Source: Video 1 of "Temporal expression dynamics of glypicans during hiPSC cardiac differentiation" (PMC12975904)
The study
The authors differentiate human induced pluripotent stem cells (line SCVI20) towards cardiomyocytes with a commercial, chemically defined kit on Matrigel-coated 6-well plates, and measure the expression of the six glypican genes at stages from day 0 to day 15. From day 10 the cells are kept for 5 days in glucose-free medium with lactate to select for cardiomyocytes.

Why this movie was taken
It is part of the basic characterisation of the cells at the end of the protocol. A label in the frames reads "hiPSC-derived cardiomyocyte (D15)"; it is absent from the first frame and present in the last. One field of unlabelled live cells is filmed through a microscope with a colour camera (AmScope 14MP); no fluorescent marker or drug treatment is mentioned, so the colours report no marker. Single panel with black bars at the sides. Frame interval, magnification and scale are not given, and some of the 242 frames are duplicates.

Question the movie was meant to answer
What do the cells do at day 15 without any stimulation; is there any movement in the culture, and if so where and with what timing?

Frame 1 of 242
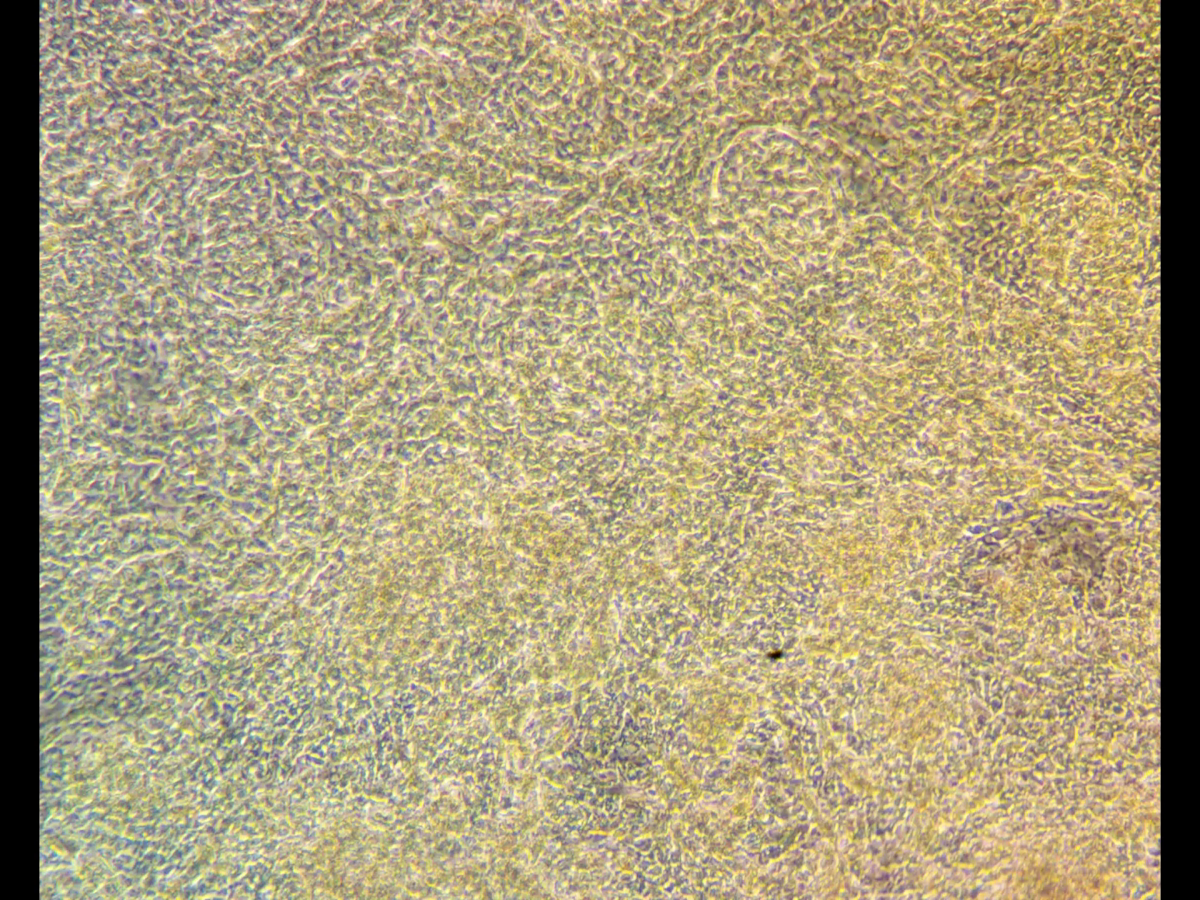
These cells began as human pluripotent stem cells and, after fifteen days of directed differentiation, should now be largely cardiomyocytes. The last five days in lactate without glucose favour them, because cardiomyocytes can oxidise lactate while most other cell types starve. In young hiPSC-cardiomyocytes generally, the membrane depolarises by itself, through pacemaker current and rhythmic calcium release from the sarcoplasmic reticulum. L-type channels then admit calcium, ryanodine receptors release more, and troponin lets myosin pull on actin until SERCA and the sodium-calcium exchanger clear the calcium. Gap junctions pass the depolarisation between neighbours, and adherens junctions and desmosomes transmit the pull. The movie asks whether this machinery runs unstimulated, and whether the culture moves as one sheet or as separate patches.

Here the cells form a dense, continuous layer with no obvious bare gaps, so the contacts needed for coupling are plausible. Refractile cell edges run in local swirls, one bounded by a curved ridge, and a darker patch is probably thicker, piled-up tissue; both may reflect uneven tension or growth. Without a marker, cardiomyocytes cannot be told from surviving stromal cells, and a single frame cannot show whether the layer is contracting, relaxed or quiescent. It serves as the reference position for any later displacement.

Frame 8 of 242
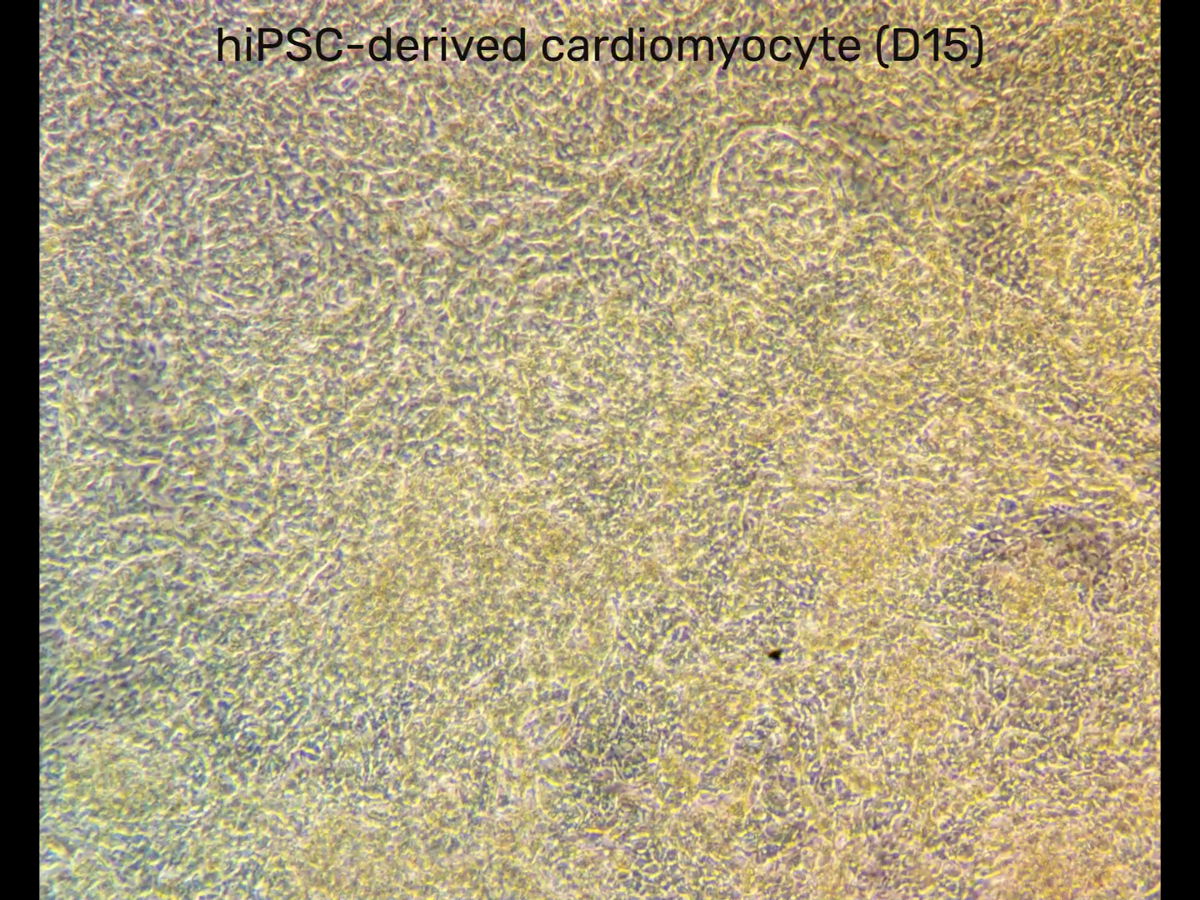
The layer is already contracting when the movie opens, and this interval takes it from shortening into early relaxation. From frame 1 to about frames 4-6 the cells of the dark patch and those beside the small particle are still being drawn toward the tissue between them, so the patch narrows. By frames 7-8 the cells beside the particle are sliding back and the patch is starting to. Cells across the field from the patch are still being displaced, and travel about as far. The tissue near the curved ridge moves much less.

The particle keeps its place while the cells around it slide past, so it is not attached to them. Regions also move in different directions at different times, which excludes a shift of the whole dish.

Such motion is far too fast for migration or growth. It fits calcium-triggered shortening of cardiomyocytes joined by adherens junctions and desmosomes, with relaxation starting in some cells while others are still moving. Calcium is not seen. The beat began before recording, so neither its start nor its rhythm can be read yet.

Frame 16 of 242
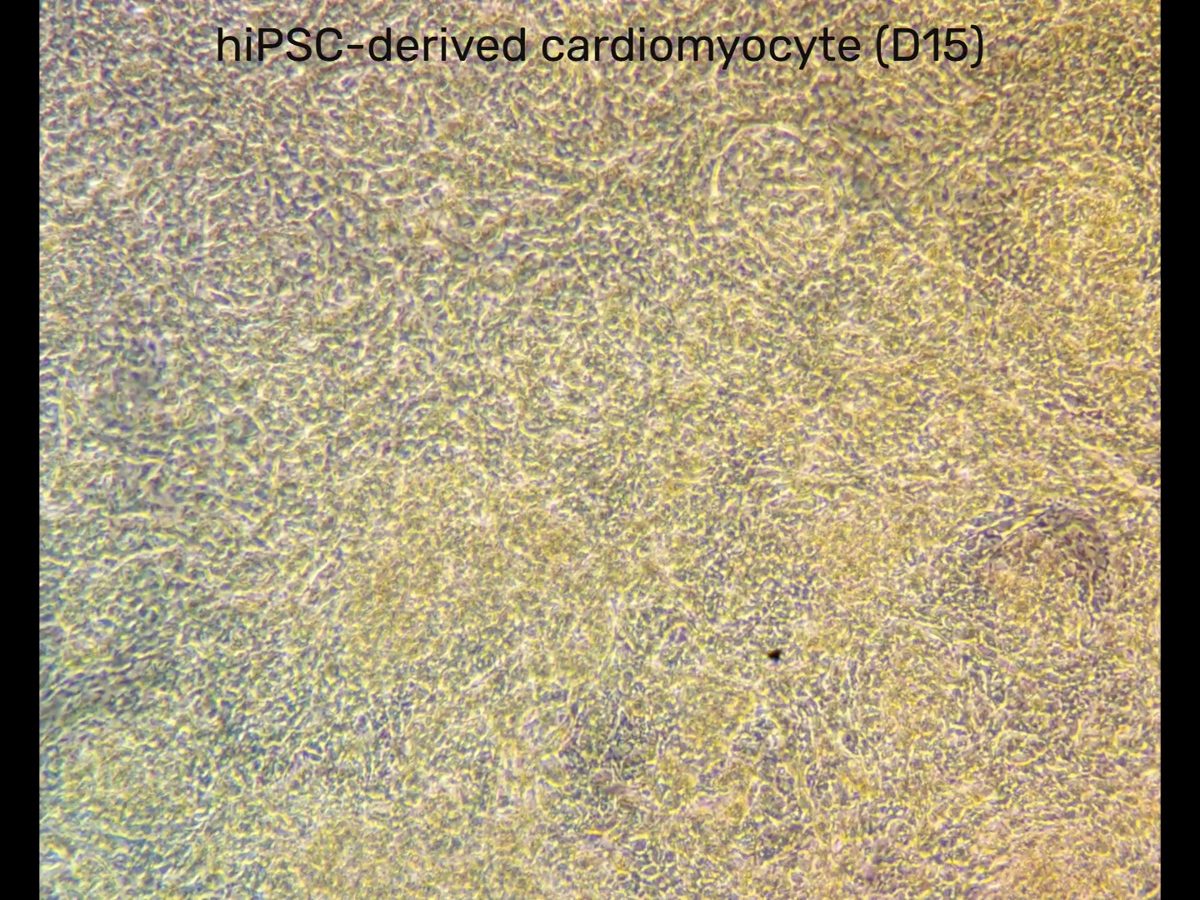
The tissue relaxes after the beat under way at the start, and it does so in sequence. The cells beside the particle recoil first. The dark patch follows, its area broadening and the outlines along its upper border resolving into a distinct arch by about frames 12-13. Cells beyond the patch, on the ridge side, behave differently: earlier drawn toward the patch, they now move away from it, reach their farthest point near frames 14-15, and turn back only by frame 16. They are probably contracting in their own turn while the patch relaxes. Cells across the field from the patch also slide back.

Relaxation must wait for SERCA and the sodium-calcium exchanger to lower calcium and for cross-bridges to detach, while stretched neighbours and matrix pull the cells back. Calcium itself is not seen here.

The reversal fits a beat, with no lasting rearrangement of the layer. Motion is not confined to the patch: in these frames the cells beyond it move about as far as it does. A second beat is needed to show rhythm.

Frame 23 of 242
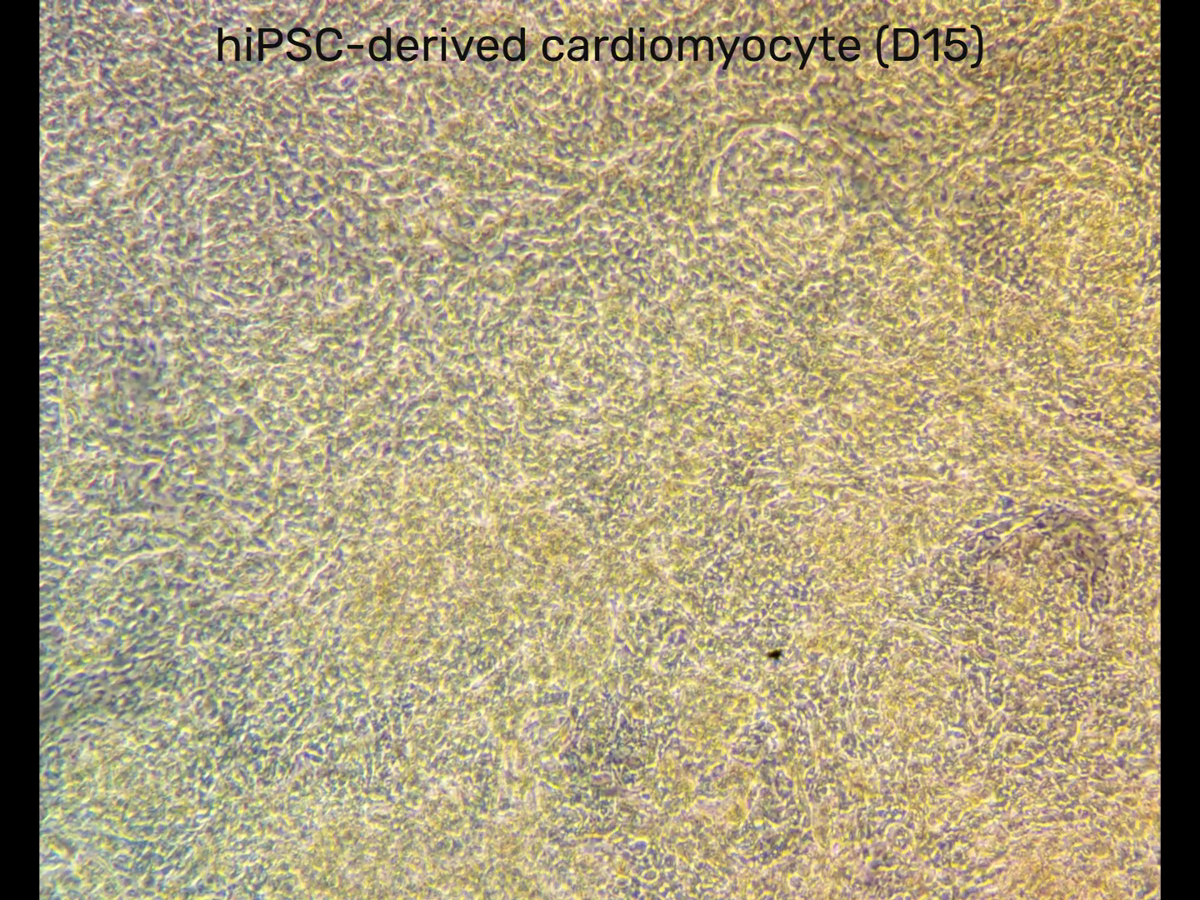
The layer passes through its quietest phase, as expected of cardiac tissue between beats, but it does not become fully still. The arch over the dark patch and the surrounding swirls keep their relaxed pattern while the cells settle slowly, most of all beyond the patch on the ridge side, where recoil began last. By about frames 21-23 the cells around the particle and patch have begun a slow common drift toward the field margin that lies beyond the particle, away from the curved ridge. No second fast contraction has begun, so if the tissue is rhythmic its period exceeds about 22 frames; without a frame interval this cannot be turned into a rate.

The settling is probably viscoelastic recoil or a slow decay of residual tension. The drift could be its tail or an early pull from tissue outside the field. Quiet need not mean electrical silence: in spontaneously active hiPSC-cardiomyocytes, local calcium releases and membrane currents act as coupled clocks that bring the membrane to threshold (PMC13466060), and none of this need move the cells.

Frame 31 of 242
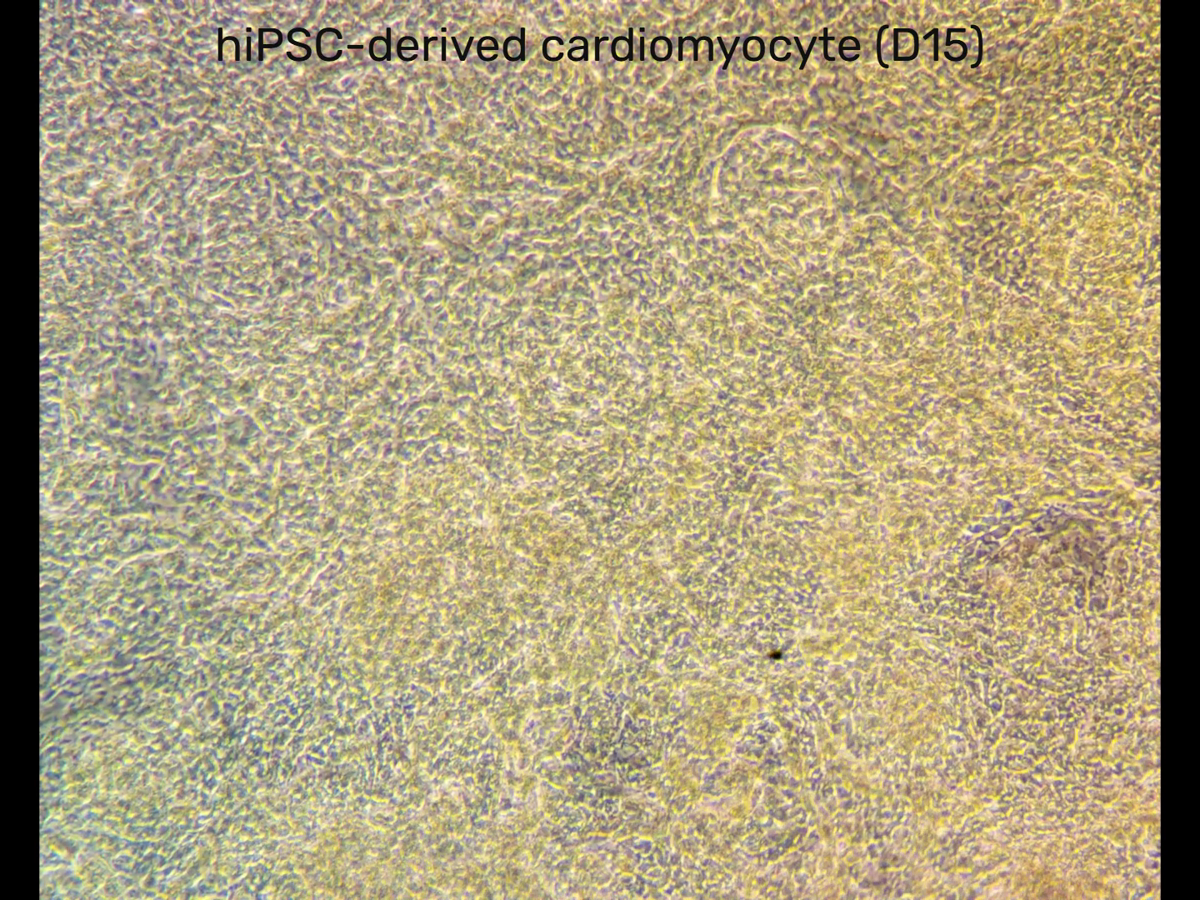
The tissue begins a second contraction, and it enters from one side. After the slow drift noted earlier, fast movement starts near frames 27-28 in the cells nearest the field margin beyond the particle, on the side away from the curved ridge. Cells beside the particle shorten most quickly around frames 29-31, and a fine bright strand between particle and patch fades. The patch is only starting to shorten at frame 31, its arch still recognisable, after being stretched slightly. The particle stays fixed as tissue slides past it.

Frame 31 resembles the opening frame, when a beat was also under way, so the period is probably about 30 frames, though one interval cannot establish regularity. Recurrence after a pause fits cells that depolarise to threshold, release calcium and shorten.

The order fits excitation spreading from that margin, where shortening is seen first; the origin may lie outside the field. The slight stretch of the patch shows passive pull, but its own convergence afterwards points to active contraction.

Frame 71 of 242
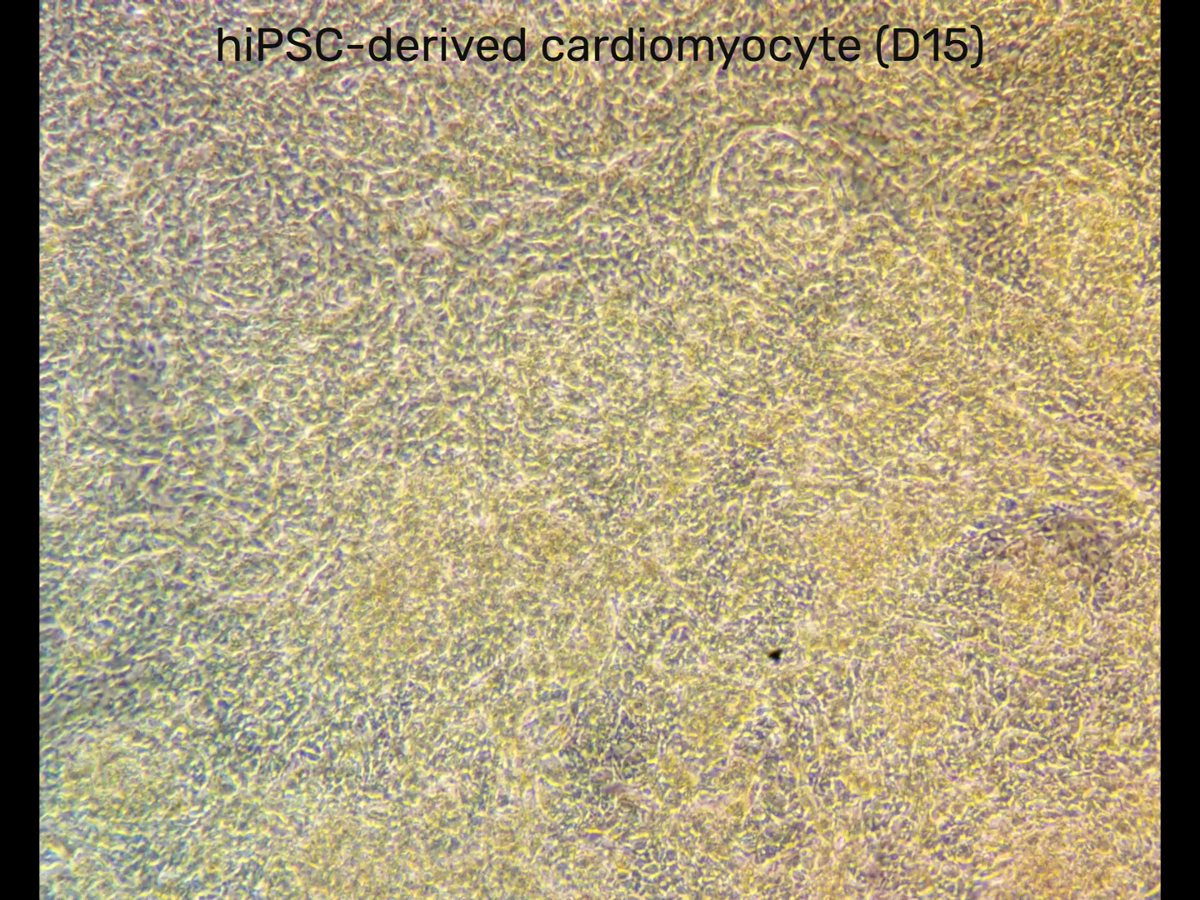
The tissue completes one beat and runs through most of another, and the beat travels across the layer. In the first, the dark patch shortens fastest near frame 32 and is most contracted near frame 37. Cells across the field contract strongly at nearly the same time, and small islands in mid-field follow at about frames 33-35. Cells beyond the patch on the ridge side and those farthest from the starting margin shorten only near frames 39-40. The patch has its arch back by about frames 45-49. The next beat starts at the same margin near frame 58, one period of about 31 frames later, and reaches the patch near frame 63. At frame 71 the patch is relaxing while the farthest cells are in mid-contraction.

Shortening is therefore not confined to the patch, and its spread takes about 12 frames. This fits excitation passing through gap junctions, with each region releasing and clearing calcium in its turn. In other hiPSC-cardiomyocyte sheets, however, the order of contraction did not always follow the order of excitation (PMC7511828), so motion alone cannot map conduction.

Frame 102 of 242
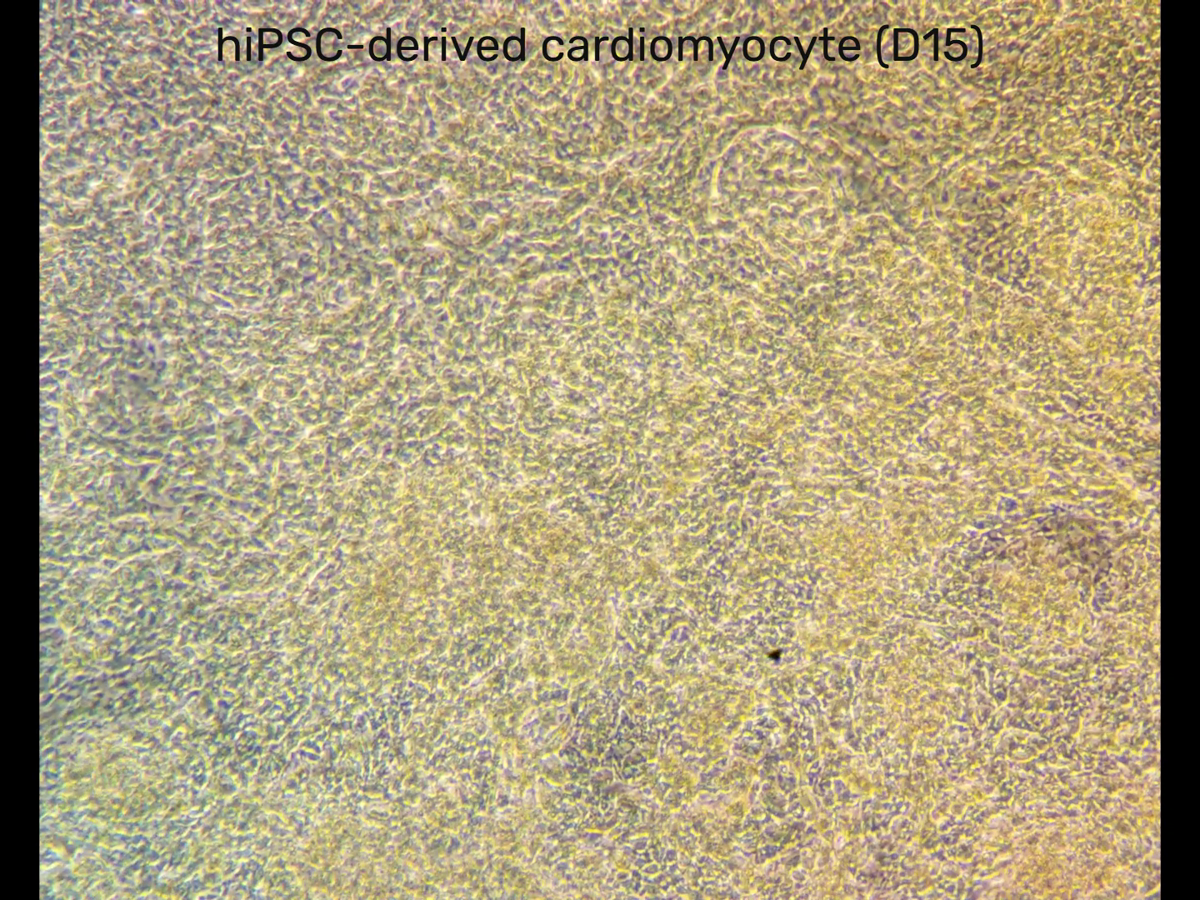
The tissue relaxes and beats again by the same route, so its contraction now looks rhythmic. The farthest cells finish shortening after frame 71 while the dark patch regains its arch by about frame 76. The layer then settles, with the slow drift toward the starting margin returning before the beat. Fast movement begins there near frame 89. Cells beside the particle shift while the arch is still largely intact, the patch shortens fastest near frame 94 and is most contracted near frame 99. By frame 102 it is relaxing while cells beyond it on the ridge side contract.

Onsets near frames 27, 58 and 89 give a steady period of about 31 frames, and frames 41, 71 and 102 catch nearly the same phase. Such regularity fits a stable pacemaking process, probably coupled membrane currents and calcium cycling, better than random twitches. The repeated order makes a fixed source at or beyond that margin likely, though motion cannot identify a pacemaker.

The resting pattern returns without visible displacement, so the beats leave cell contacts and layer architecture intact.

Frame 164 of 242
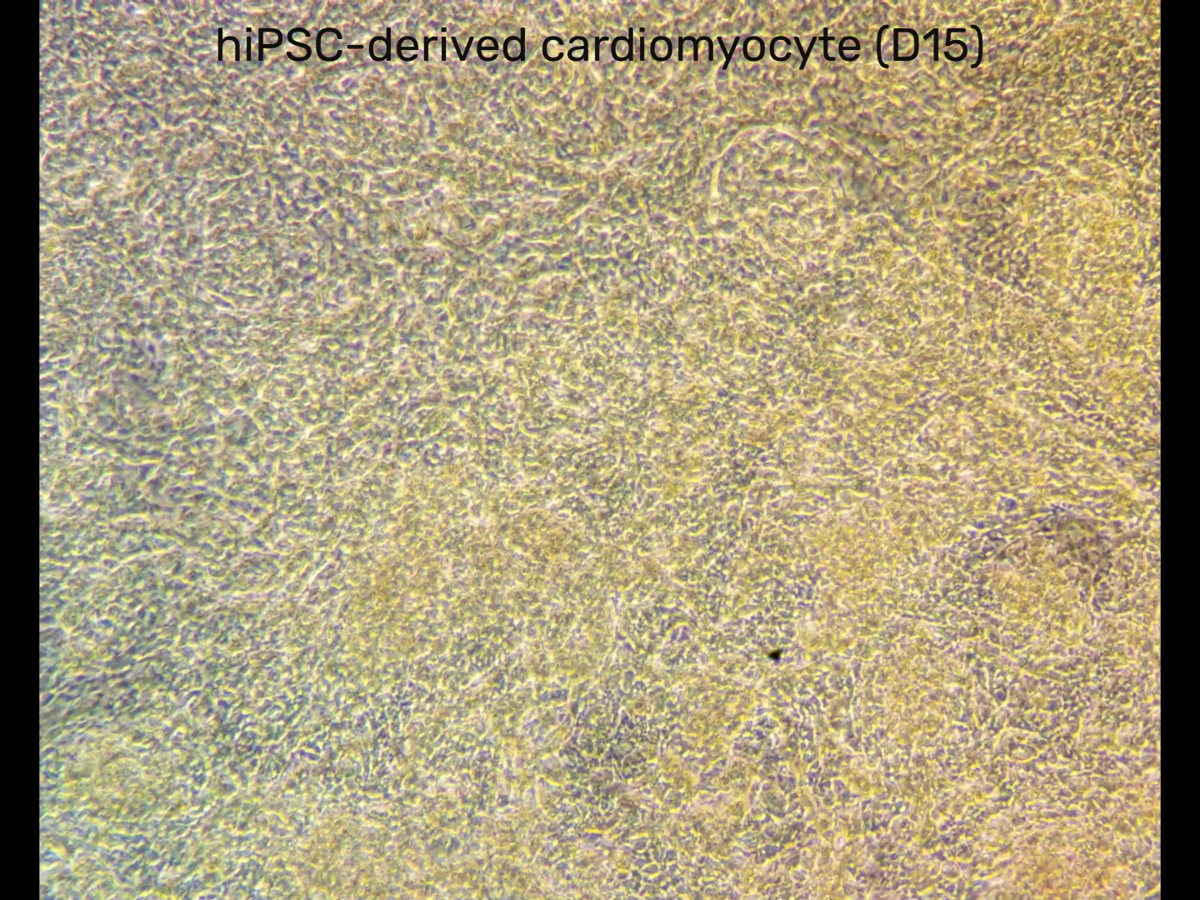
The tissue completes two more beats along the same route with unchanged timing and strength. Fast movement starts at the same margin near frames 120 and 151, and the dark patch is most contracted near frames 130 and 161. In the second of these beats, at frame 153, the cells beside the particle have shifted and the fine strand has faded while the arch persists; the patch then narrows, and by frame 164 it is recovering while the cells farthest from the starting margin contract. Frames 102, 134 and 164 show nearly the same phase.

The repeated order favours one activation route over randomly shifting initiation sites. Because the regions contract in turn, motion somewhere in the layer fills more than half of each cycle, although each region's own shortening is briefer. Relaxation beside the particle is somewhat slower than shortening. In hiPSC-cardiomyocytes generally, missing T-tubules make calcium rise and fall slowly (PMC5808345), which may contribute.

Each region moves nearly the same distance in successive beats, giving no sign of fatigue or remodelling, so calcium removal and ATP supply are probably keeping pace.

